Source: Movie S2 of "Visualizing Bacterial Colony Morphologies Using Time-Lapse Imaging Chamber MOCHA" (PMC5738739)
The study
The authors build a humidified chamber with a double-decker petri dish, in which a lower water reservoir feeds the upper agar plate through a paper wick, and use it to film microbial growth at the millimetre-to-centimetre scale for days to weeks.

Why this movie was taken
It is an example of a cocultured interaction filmed at magnified scale, to see colony texture, colour and shape. Bacillus (white colonies) and Serratia (red colonies) were inoculated together on agar as an artistic drawing of a flower. The strain list gives B. subtilis E42 and S. marcescens, but the text on this movie names only the genera. Colours are those of the colonies; no fluorescent marker is described. Single view from above, standard camera with a 100-mm macro lens. The general method is one picture every 10 min, played at 33 frames/s; the paper says the first 8 s represent 41 h. Chamber temperature 22 to 25°C. No scale bar or clock is visible in the two frames checked.

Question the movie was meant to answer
How do the two bacteria grow relative to each other over time when cocultured, and how do colony texture, colour and shape change?

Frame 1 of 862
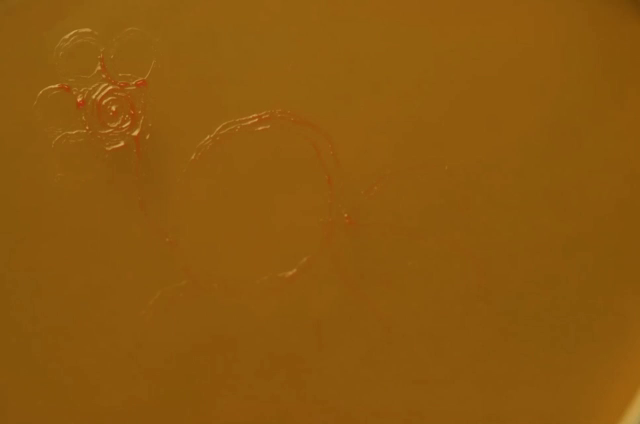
Two bacteria share one agar surface here: Bacillus, a Gram-positive spore-former, and Serratia, a Gram-negative enterobacterium. Each feeds on nutrients diffusing through the agar, and each line of cells should thicken and widen as cells divide, fastest where fresh medium remains. In other work, B. subtilis binds its cells in an exopolysaccharide and TasA protein matrix that makes colonies opaque and wrinkled, while S. marcescens makes the pigment prodigiosin at high density, favoured by cool temperatures like this chamber's. Both species can secrete surfactants that help cells spread, and antimicrobials that could restrain a neighbour. The experiment asks which partner gains ground where the drawn lines meet, and how texture and pigmentation develop.

At this point the system is essentially an inoculum. The flower head, petals, stem and large loop are thin, glistening tracks, probably wet cell suspension or grooves in the agar, with no raised colony edges. Pigment already marks Serratia in the flower head, stem and loop; it was probably carried over from the starter culture rather than made here. Bacillus cannot yet be identified, since no opaque growth has formed; its cells may lie in the unpigmented tracks. The agar in the close-up is almost bare, with only faint traces, so most of the plate is still unoccupied territory.

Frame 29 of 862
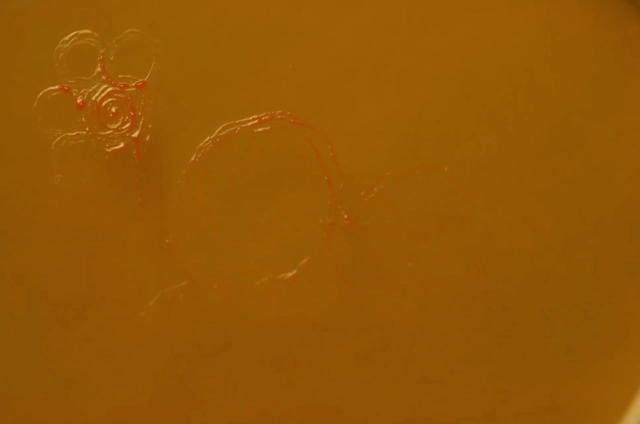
Both populations are probably in lag phase or their first divisions, building cell number without yet forming a raised colony. About 4.5 h have passed at the stated imaging rate. At 22 to 25°C, cells taken from a starter culture must first remake ribosomes and enzymes for the new medium, and a few doublings would add only a microscopically thin layer.

The hint of change is a slow, steady gain in surface relief, by roughly a fifth to a third, in the more visible petals and along the loop's upper arc, while the stem and lower loop stayed flat. The rise continues after the early jump in illumination, so lighting does not explain it. Early cell layers where the inoculum was thickest could cause it, but so could water redistributing along the grooves, so growth is not established. No opaque Bacillus growth has appeared and no track has clearly widened.

Serratia's pigment stays in the inoculated places, with no clear spread or deepening, which fits carried-over prodigiosin. The partners show no visible interaction yet.

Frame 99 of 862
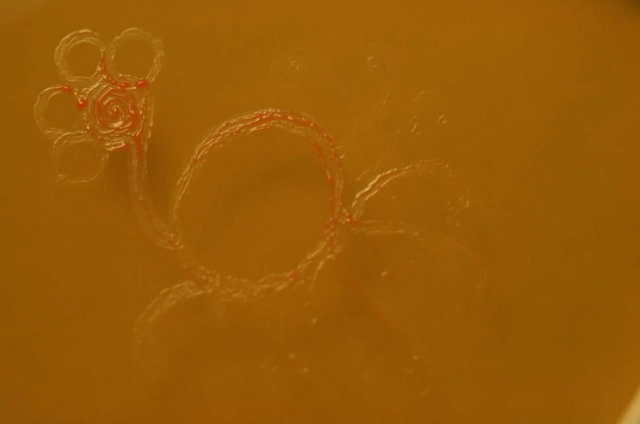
Both populations are dividing, and cells are now building visible colony along most of the drawing. They did not all emerge together: relief in the petals and the loop's upper arc kept rising slowly through the first hours, while the stem, lower loop and right-hand branches stayed nearly flat until about 9 to 13 h and then grew quickly towards 16 h. Raised ridges then filled the gaps in the loop, and the stem, the lowest petal and the branches beyond the loop emerged. Sparsely seeded stretches probably need more doublings to become visible, so a late start need not mean a longer lag. Agar I called unoccupied had therefore been seeded in places, and small separate colonies now dot it, perhaps grown from stray cells.

Serratia's pigment has not kept pace. It stayed about constant in the flower head, rose slightly on the loop's right side only in the last hour or so, and faded to about half in the upper stem as unpigmented ridge built up over or among the pigmented cells. These lineages are therefore adding biomass with little new prodigiosin. The translucent ridges could be Bacillus before matrix makes it opaque, or young Serratia. Neither partner visibly inhibits or overgrows the other yet.

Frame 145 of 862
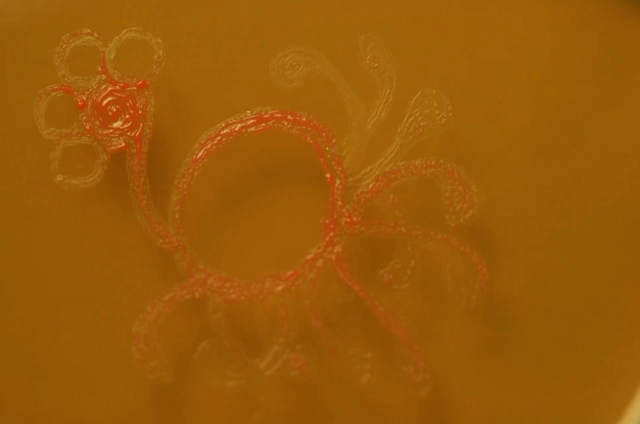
Serratia has moved from mainly building biomass to making pigment in quantity. Ridges that were translucent at about 16 h, in the lower loop, lower stem and several branches, became pigmented by about 24 h, most strongly in the last 3 to 4 h, so many of them were young Serratia. Pigment deepened first in the thicker tracks, then appeared along whole branches rather than advancing as a front. This suggests local synthesis by each lineage as it becomes crowded. In other work, nutrient limitation and, in some strains, quorum sensing switch on prodigiosin genes, and the hydrophobic pigment stays largely with the cells.

The upper branches also thickened from faint traces into ridges but remain unpigmented, as does most of the lowest petal, making them candidates for Bacillus, though not yet opaque. Two petals gained pigment late along parts of their outlines, so they may contain Serratia or a mixture. Several dots I attributed to stray cells now lie within drawn branches. Tracks have widened little, and neither partner visibly inhibits the other.

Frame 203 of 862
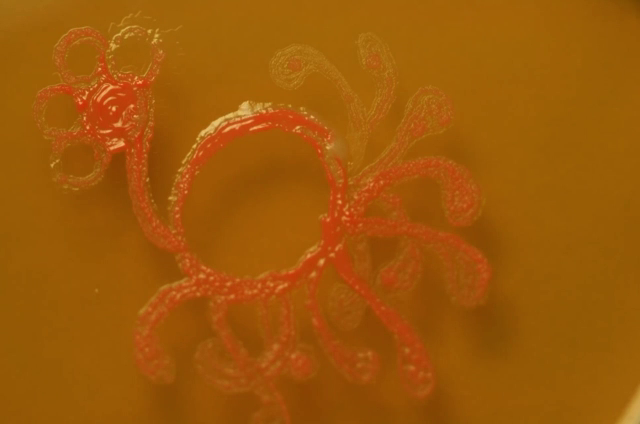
Bacillus is probably now declaring itself, as opaque, pale growth breaks out of the pigmented Serratia. A small pale knob appeared on the loop's outer edge at about 26 h, enlarged, and from about 31 h spread along the outer flank toward the stem. The densest petal became pale and, by about 32 h, sent fine tendrils onto bare agar. Cells probably grow outward because fresh nutrients lie there; in other work, surfactin helps B. subtilis slide or swarm, and matrix makes its colonies opaque. A hazy patch also interrupts the loop's pigmented ridge near the upper branches. Bacillus may be overgrowing Serratia there, but trapped fluid is possible, and killing is not shown.

Serratia meanwhile thickened and pigmented nearly every branch by about 34 h, with little spread beyond the drawing. Pigment now also marks the upper branches, first at their tips and most strongly in the lowest of the three, so my reading of them as Bacillus candidates looks wrong: they contain at least some Serratia.

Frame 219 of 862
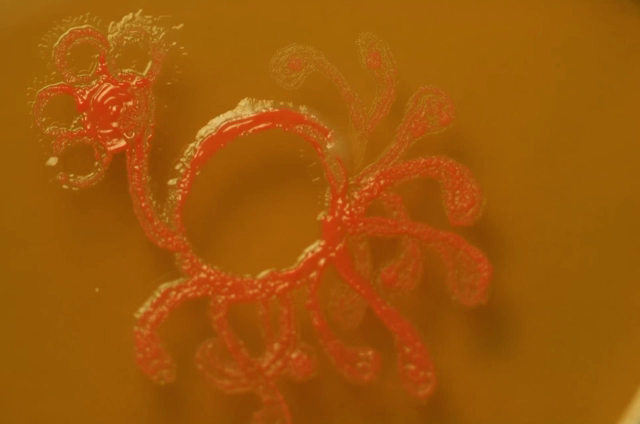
Outward spreading, probably by Bacillus, has gone from one petal to several over about 2.7 h, as if many sites reached the density needed at nearly the same time. Short radial tendrils now fringe the neighbouring petals as well as the densest one, extending mostly from about 35 h. Their aim at bare agar fits cells moving in bundles toward fresh nutrients, perhaps over a surfactant film too thin to see. In other work, B. subtilis slides without flagella in such bundles, which need both surfactin and matrix producers (PMC4403855). S. marcescens can also swarm, and swarming cells often lack pigment, so the unpigmented tendrils alone do not identify the species.

Opaque growth is more convincingly Bacillus: the loop's pale outer flank thickened and pushed lobes toward the stem, and a pale knob on the lowest petal enlarged. Late in the interval, pale spots and short streaks also appeared on the loop's inner side, near the branch junction.

Pigmented Serratia kept most of its tracks, but the half of the flower head nearest the stem changed from smooth pigmented growth to a stippled surface. This is an early sign that other cells are overgrowing or mixing with Serratia there. The hazy patch barely changed, weakening the idea of active overgrowth at that site.

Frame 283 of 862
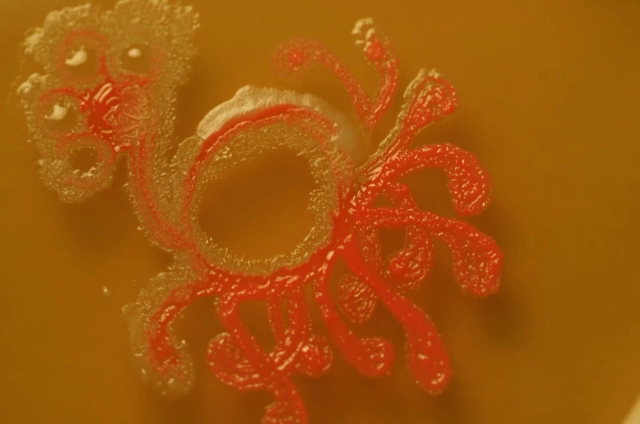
Spreading cells, probably Bacillus, have turned scattered outgrowths into a continuous community over about 10.7 h. Petal tendrils lengthened, branched and merged into a rough pale mat, while streaks inside the loop multiplied and joined into a broad inward-growing band. Division probably fills the gaps behind the moving edge, and matrix may help build the rough texture. The loop's opaque outer flank widened more slowly and stayed smoother, perhaps a different growth state.

Similar growth now borders the stem and lowest left branch, then emerged late at two upper branch tips. Many right-hand branches only deepened in pigment, probably because they hold mostly Serratia; that contrast makes Serratia swarming a weaker explanation for the fringe.

Serratia is losing visible ground in more places: pigment thinned in the petals and stem and at the hazy patch, which enlarged, while fine ridges replaced the stippling on the flower head. Overgrowth or mixing could explain this without killing. At about 46.7 h, smooth pools with bright glints flooded the centres of all four petals at once, hiding rough growth already there. They appeared together with an abrupt refocus, so they are probably fluid from handling or condensation and not bacterial growth.

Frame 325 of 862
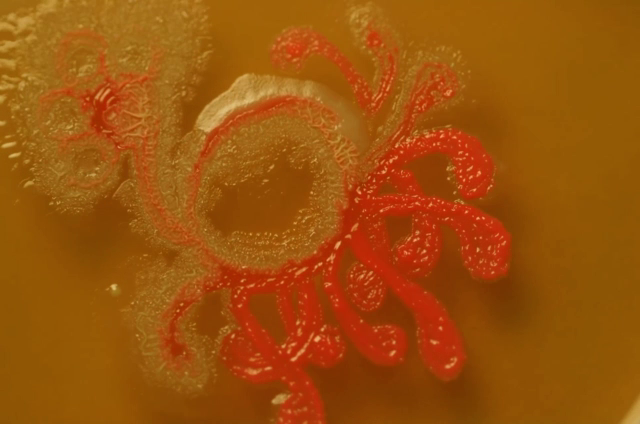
The probable Bacillus is still expanding over about 7 h, but now by several modes. Beyond the petals, cells advance as separate long streaks running ahead of the mat from about 49 h. Inside the loop, the band closes in from the upper and lower rims, leaving a smaller bare centre, while the opaque outer flank barely advances. The contrast suggests different spreading states. It need not separate motile from matrix-making cells, because in other work B. subtilis sliding needs surfactin and matrix producers together (PMC4403855).

The pools in the petals drained one after another and were gone by about 48.7 h, some briefly spreading first, and rough growth reappeared beneath them. They were therefore fluid that soaked in or evaporated, and they left the mat visibly intact.

Upper branch tips changed from compact knobs into broad fringes, most clearly after 51 h. Small pale buds appeared on the inner side of the uppermost right-hand branch from about 50 h and multiplied, away from any advancing front, so a minority of Bacillus was probably seeded there. Serratia otherwise holds those branches with strong pigment, but its pigment thinned further in the petals, stem and lowest left branch and broke into wrinkled strips at the hazy patch, consistent with mixing or overgrowth.

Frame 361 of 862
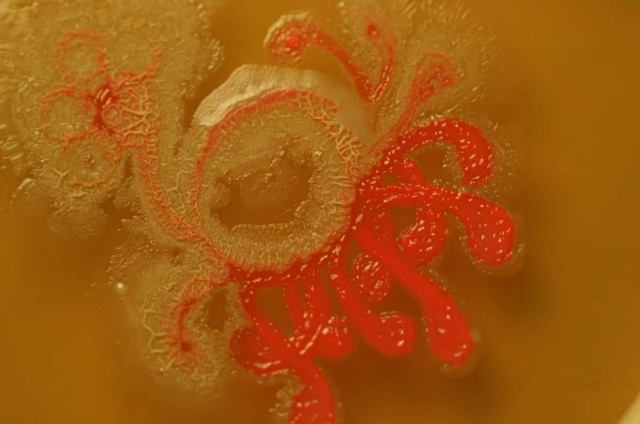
Probable Bacillus is consolidating ground it has covered while new spreading starts around the Serratia-rich branches. Over about 6 h, the upper branch fringes lengthened and merged into a fan, and fresh growth filled between the streaks beyond the petals.

Behind these fronts, raised wrinkles sharpened into nets across the stem and lowest left branch and into radial ribs on the loop's right side. In other work, a stiff B. subtilis matrix buckles as crowded cells push against it, with local cell death helping to place folds; death is not visible here. Serratia's pigment thinned further along these wrinkled tracks and now also in the upper branches, as the fan spread around them.

The buds on the uppermost right-hand branch became a scattered fringe, and from about 59 h thin rims and a pale tip bud appeared on neighbouring branches. Either sparse Bacillus was seeded there too or Serratia itself is starting to spread, so my contrast against Serratia swarming is weaker. Those branches remain strongly pigmented. By about 56 h a smooth patch emerged in the loop's centre, where flecks had run ahead of the upper band and continuous with them, so a thin cell layer is a likely reading, though fluid remains possible.

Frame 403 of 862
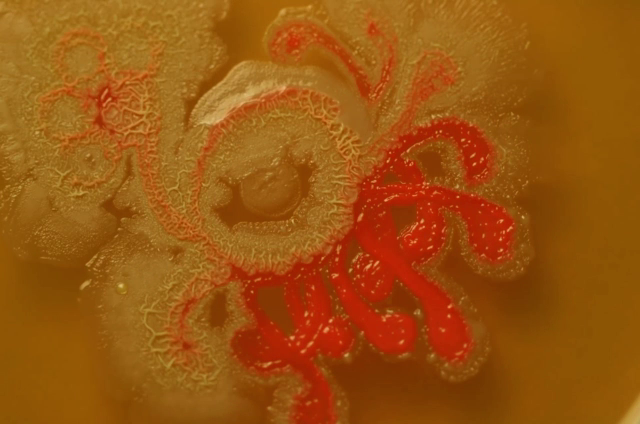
Thin, unpigmented growth has now extended around nearly all the Serratia-rich branches. Over about 7 h, the scattered rims seen at about 60 h joined into continuous halos that follow each branch's outline, while beyond the uppermost right-hand branch cells still advance as separate streaks. Halos this even must be fed from along the whole branch edge. Sparse Bacillus mixed throughout could do this, but so could Serratia spreading with little pigment; later pigmentation of the halos would favour Serratia. The pigmented cores barely changed and stayed intense, so nothing shows Serratia being displaced there.

The probable Bacillus mats beside the petals and lowest left branch pushed broad, smoother lobes onto bare agar, and the upper fan lengthened. Narrow gaps persist where these mats face each other, perhaps because nutrients are depleted or inhibitors accumulate between them.

The patch in the loop's centre gained a sharp rim, which favours a cell layer over free fluid, though a pinned drop remains possible. Its upper edge joins the flecks at the front of the upper band; bare agar separates it from the slowly closing band elsewhere.

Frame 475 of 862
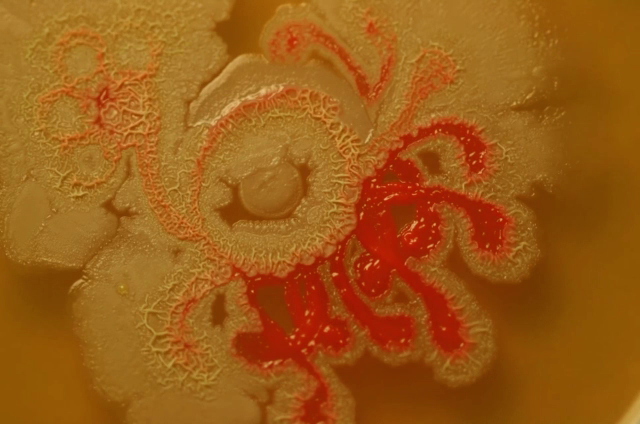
Matrix-producing Bacillus now probably occupies the halos around the Serratia-rich branches. Over about 12 h the halos stayed unpigmented and buckled into radial wrinkles, first beside the uppermost right-hand branch and, mostly after 73 h, around its neighbours. This repeats the wrinkling seen earlier at the petals and stem, so sparse Bacillus that needed longer to build up now explains the halos better than swarming Serratia.

The wrinkles reach into the pigmented cores, whose smooth margins became pale, serrated fringes. The cores of the uppermost, second and lowest right-hand branches all narrowed, losing roughly a fifth or more of their pigmented area. My note that nothing showed Serratia being displaced here no longer holds, although mixing or overgrowth would look the same as loss of cells. The halo fronts advanced only modestly, so growth is going more into thickening and folding.

Elsewhere, streaks filled into smoother mats and the lower-left lobes spread. The loop's opaque flank dulled, perhaps flattening or drying. Gaps between mats and around the loop's central patch persist, consistent with depleted nutrients or local inhibition.

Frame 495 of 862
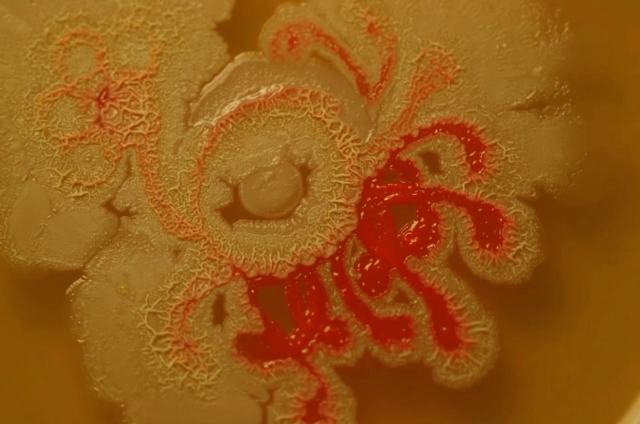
The community is mostly consolidating. Over about 3.3 h the only clear gain of ground is at the right-hand margin, where probable Bacillus beyond the uppermost right-hand branch pushed a thin film and scattered flecks steadily onto bare agar. Cells there still reach fresh nutrients. The halos around neighbouring branches crept outward only slightly, and the dark gaps between mats and around the loop's central patch stayed open. Their persistence even beside an advancing front fits local depletion or inhibition better than slow filling, although neither is measured.

Behind the edge, wrinkles in the halos became a little sharper and more connected, most clearly around the two upper right-hand branches, as would be expected if matrix-bound cells keep adding mass under confinement. The pale serrations cut deeper into several Serratia cores, not just the uppermost: each right-hand branch core lost about 7 to 11% of its pigmented area, most in the longest lower branch, while core centres kept strong pigment. Bacillus therefore appears to invade from the margins, by overgrowth or mixing, with no sign of sudden Serratia collapse.

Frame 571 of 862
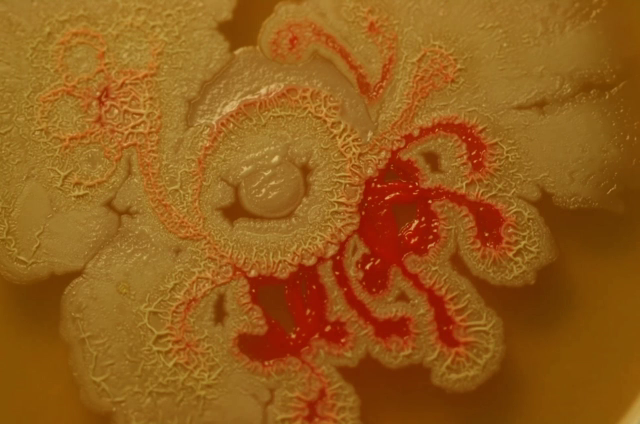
Probable Bacillus is still colonising fresh agar at one edge while the older community matures in place. Over about 12.7 h, the film beyond the uppermost right-hand branch advanced steadily, with scattered flecks running ahead and smoother growth filling in behind them, as expected if spreading cells lead and dividing cells follow. The dark gap between two lobes lengthened outward as both advanced, so the lobes avoid merging as they grow. Local depletion or secreted inhibitors could do this.

Previously smooth areas are now changing relief. The loop's central patch developed glistening ridges, mostly from about 90 h, which fits a folding cell layer better than the pinned drop I left open. The loop's opaque flank became pebbled, and wrinkles spread into the lower-left lobes, suggesting that matrix-bound growth continues there.

Serratia is losing its branch cores from the edges at different rates. Pale serrations deepened everywhere, but the two lower branches lost more than a quarter of their pigmented area, against about a tenth in the uppermost. Their centres kept strong pigment, so Bacillus is still encroaching from the margins, by overgrowth or mixing, fastest where the cores project farthest into bare agar.

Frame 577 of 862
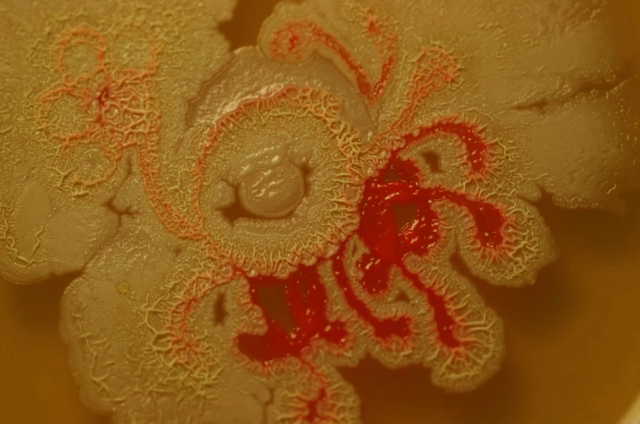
The community did not visibly change over this hour, at about 96 h. Lobe edges, wrinkle nets, Serratia's pigmented cores and the open gaps between mats all held their places. This tells us that no fast process, such as a swarming burst, abrupt collapse of folds or sudden Serratia lysis, is under way at this scale. Growth probably continues, but the slow encroachment and folding seen over the preceding half-day would be too small to register in one hour, especially where crowding and nutrient depletion limit division.

The agar beyond the right-hand lobes darkens and lightens from one image to the next, so it reflects lighting rather than a secreted product or a new cell film. Serratia's cores likewise show no pigment change beyond that flicker, which fits gradual overgrowth or mixing at their margins but cannot separate the two.

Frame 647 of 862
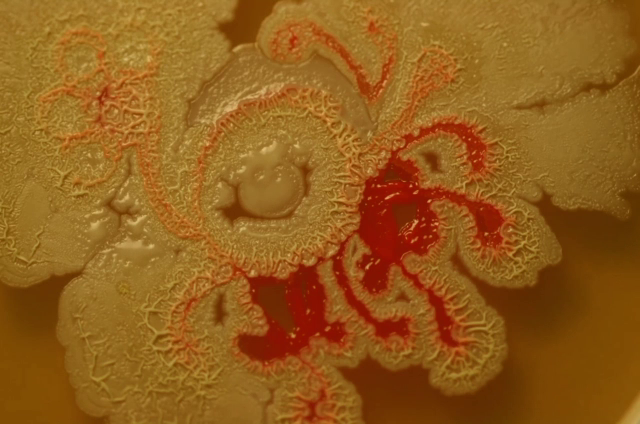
Probable Bacillus is turning its right-hand film into a firm colony edge while wet, smooth material builds up in older, crowded areas. Over about 11.7 h the scattered flecks were absorbed into continuous growth with a scalloped margin, as expected when division catches up with a slowing front. The gap between the two lobes sharpened outward and stayed open, again favouring local depletion or inhibition over slow filling.

Along the mat junctions beside the stem, small glistening folds coarsened from the start of the interval and, from about 102 h, fused into broad smooth patches. The loop's central patch likewise lost its ridges, becoming rounded and spreading over its upper rim. In other work, B. subtilis that makes poly-γ-glutamate without exopolysaccharide forms smooth, glistening, droplet-like colonies, because the polymer draws in water while exopolysaccharide cross-links the gel (PMC12934947, a preprint). A local shift in that balance could do this; lysis is also possible. The ridges I took as folding of a cell layer may therefore have been soft, wet material.

Serratia kept strong pigment where the branches join, but pale wrinkles crept further into its branch cores, and the two lower branches lost about 15 to 20% of their pigmented area.

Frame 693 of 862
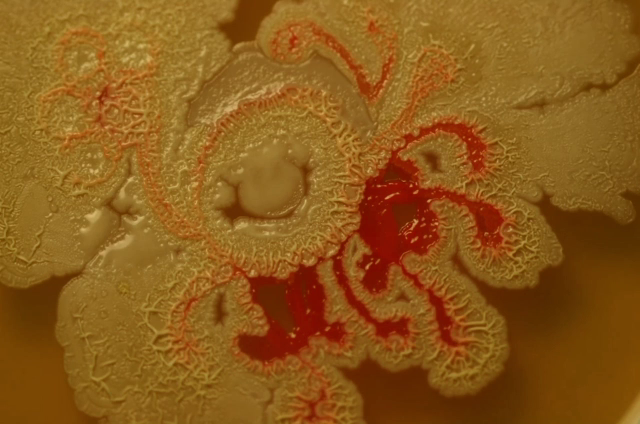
Wet, smooth material keeps building up in the crowded interior while the outer front has nearly stopped. Over about 7.7 h, glossy patches beside the stem swelled gradually and fused into broader smooth domes. The loop's central patch lost most of its remaining bumps and spread over its upper and left rim, and small glossy spots strengthened inside some petals. Bacillus probably makes mucoid polymer here, or its matrix draws water osmotically from the agar; lysis could add fluid. The material coalesces like a liquid yet stops at the narrow dark gaps, which stay open, so it is probably a viscous, cohesive gel rather than free water. That supports my revised reading of soft material over a folding cell layer.

The outer lobes crept outward only slightly, as expected if nutrients or moisture now limit growth. Encroachment on Serratia has not stopped with them: the two lower branch cores lost about a tenth of their pigmented area, close to the earlier rate, while the uppermost core and the junction barely changed. Loss of pigmented core therefore does not depend on expansion of the outer front, and can continue by mixing or overgrowth within occupied ground.

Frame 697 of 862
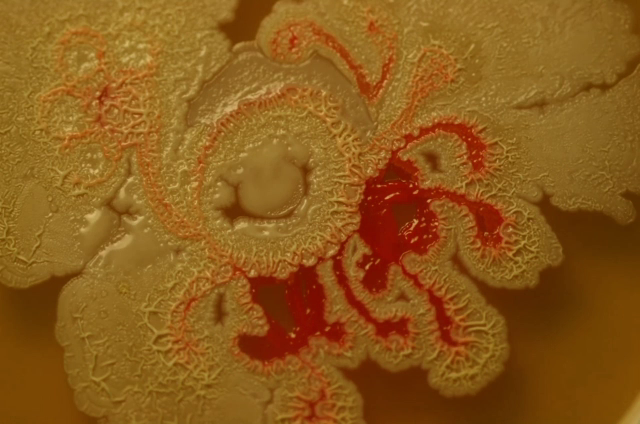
The community did not visibly change over these 40 minutes, at about 116 h. The wet domes beside the stem and the loop's central patch kept their outlines, and the dark gaps between them stayed open. The swelling therefore creeps on a scale of hours, as expected of a viscous gel gaining polymer or water slowly, with no sudden flow or burst of lysis.

Probable Bacillus also held its lobe edges and wrinkle nets around the right-hand branches, which fits a front already slowed by limited nutrients or moisture, though slow growth would be too small to see in this time. Serratia kept its pigmented cores, and the pale serrations cut no deeper. The dull, unpigmented patches enclosed by the thickest cores did not fill either, so neither partner is visibly claiming that space. Small overall brightness differences reflect lighting and do not indicate pigment synthesis or loss.

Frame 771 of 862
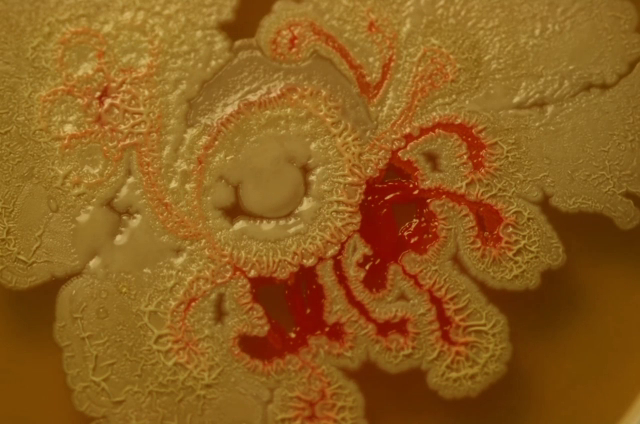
Wet, mucoid material is slowly overtaking the fine relief of the older Bacillus mat, while its outer lobes add only a thin margin over about 12 h. Between the petals and the loop, and along the upper mat, small wrinkles have softened into rounded, glistening bumps. Inside the loop, the smooth layer spread from the central patch across the upper band, erasing its texture, and a glossy rim swelled along the lower side of the gap. A gradual gain of polymer or osmotically drawn water, within or over the matrix, would explain this better than new folding, although matrix breakdown in ageing cells is also possible.

The inner part of the gap between the right-hand lobes has become shallow and partly covered, so my note that this material stops at gaps holds only in places. Lasting inhibition need not keep gaps open: fluid gel may bridge them without cell growth.

The wrinkle nets around the right-hand branches barely changed, so firm matrix probably persists there. Serratia's uppermost core lost only about 5% of its pigmented area, but the two lower cores lost about 16%. Bacillus's encroachment has therefore slowed without stalling, and remains fastest on the lower branches.

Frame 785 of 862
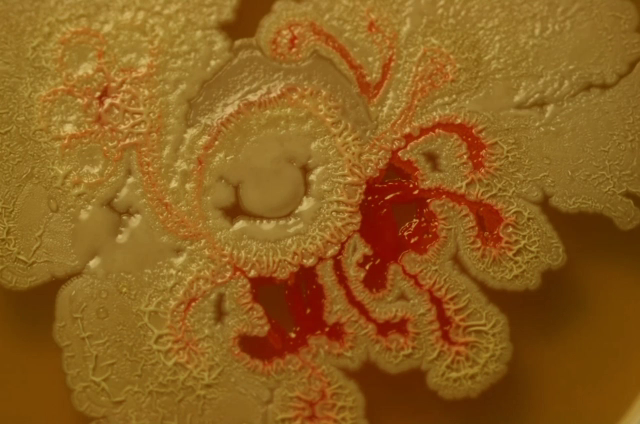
The community did not visibly change over about 2.3 h, at about 131 h. Probable Bacillus kept its lobe margins around the right-hand branches, even where they face open agar. Space alone therefore does not limit it now; depleted nutrients, drier agar or accumulated products probably slow division and motility, although an advance of a few cell widths would not show at this scale. Its wrinkle nets also held their pattern, as expected if a stiff matrix keeps folds in place after growth has slowed.

The wet domes beside the stem and in the loop's centre kept their outlines beside the remaining gaps, so the mucoid material is moving too slowly to register here. Serratia's pigmented cores and their pale, serrated edges stayed put, showing no new loss to overgrowth or mixing. Persisting pigment does not show that these cells are still active, because prodigiosin can remain after its synthesis stops. The bare agar's changing brightness reflects lighting.

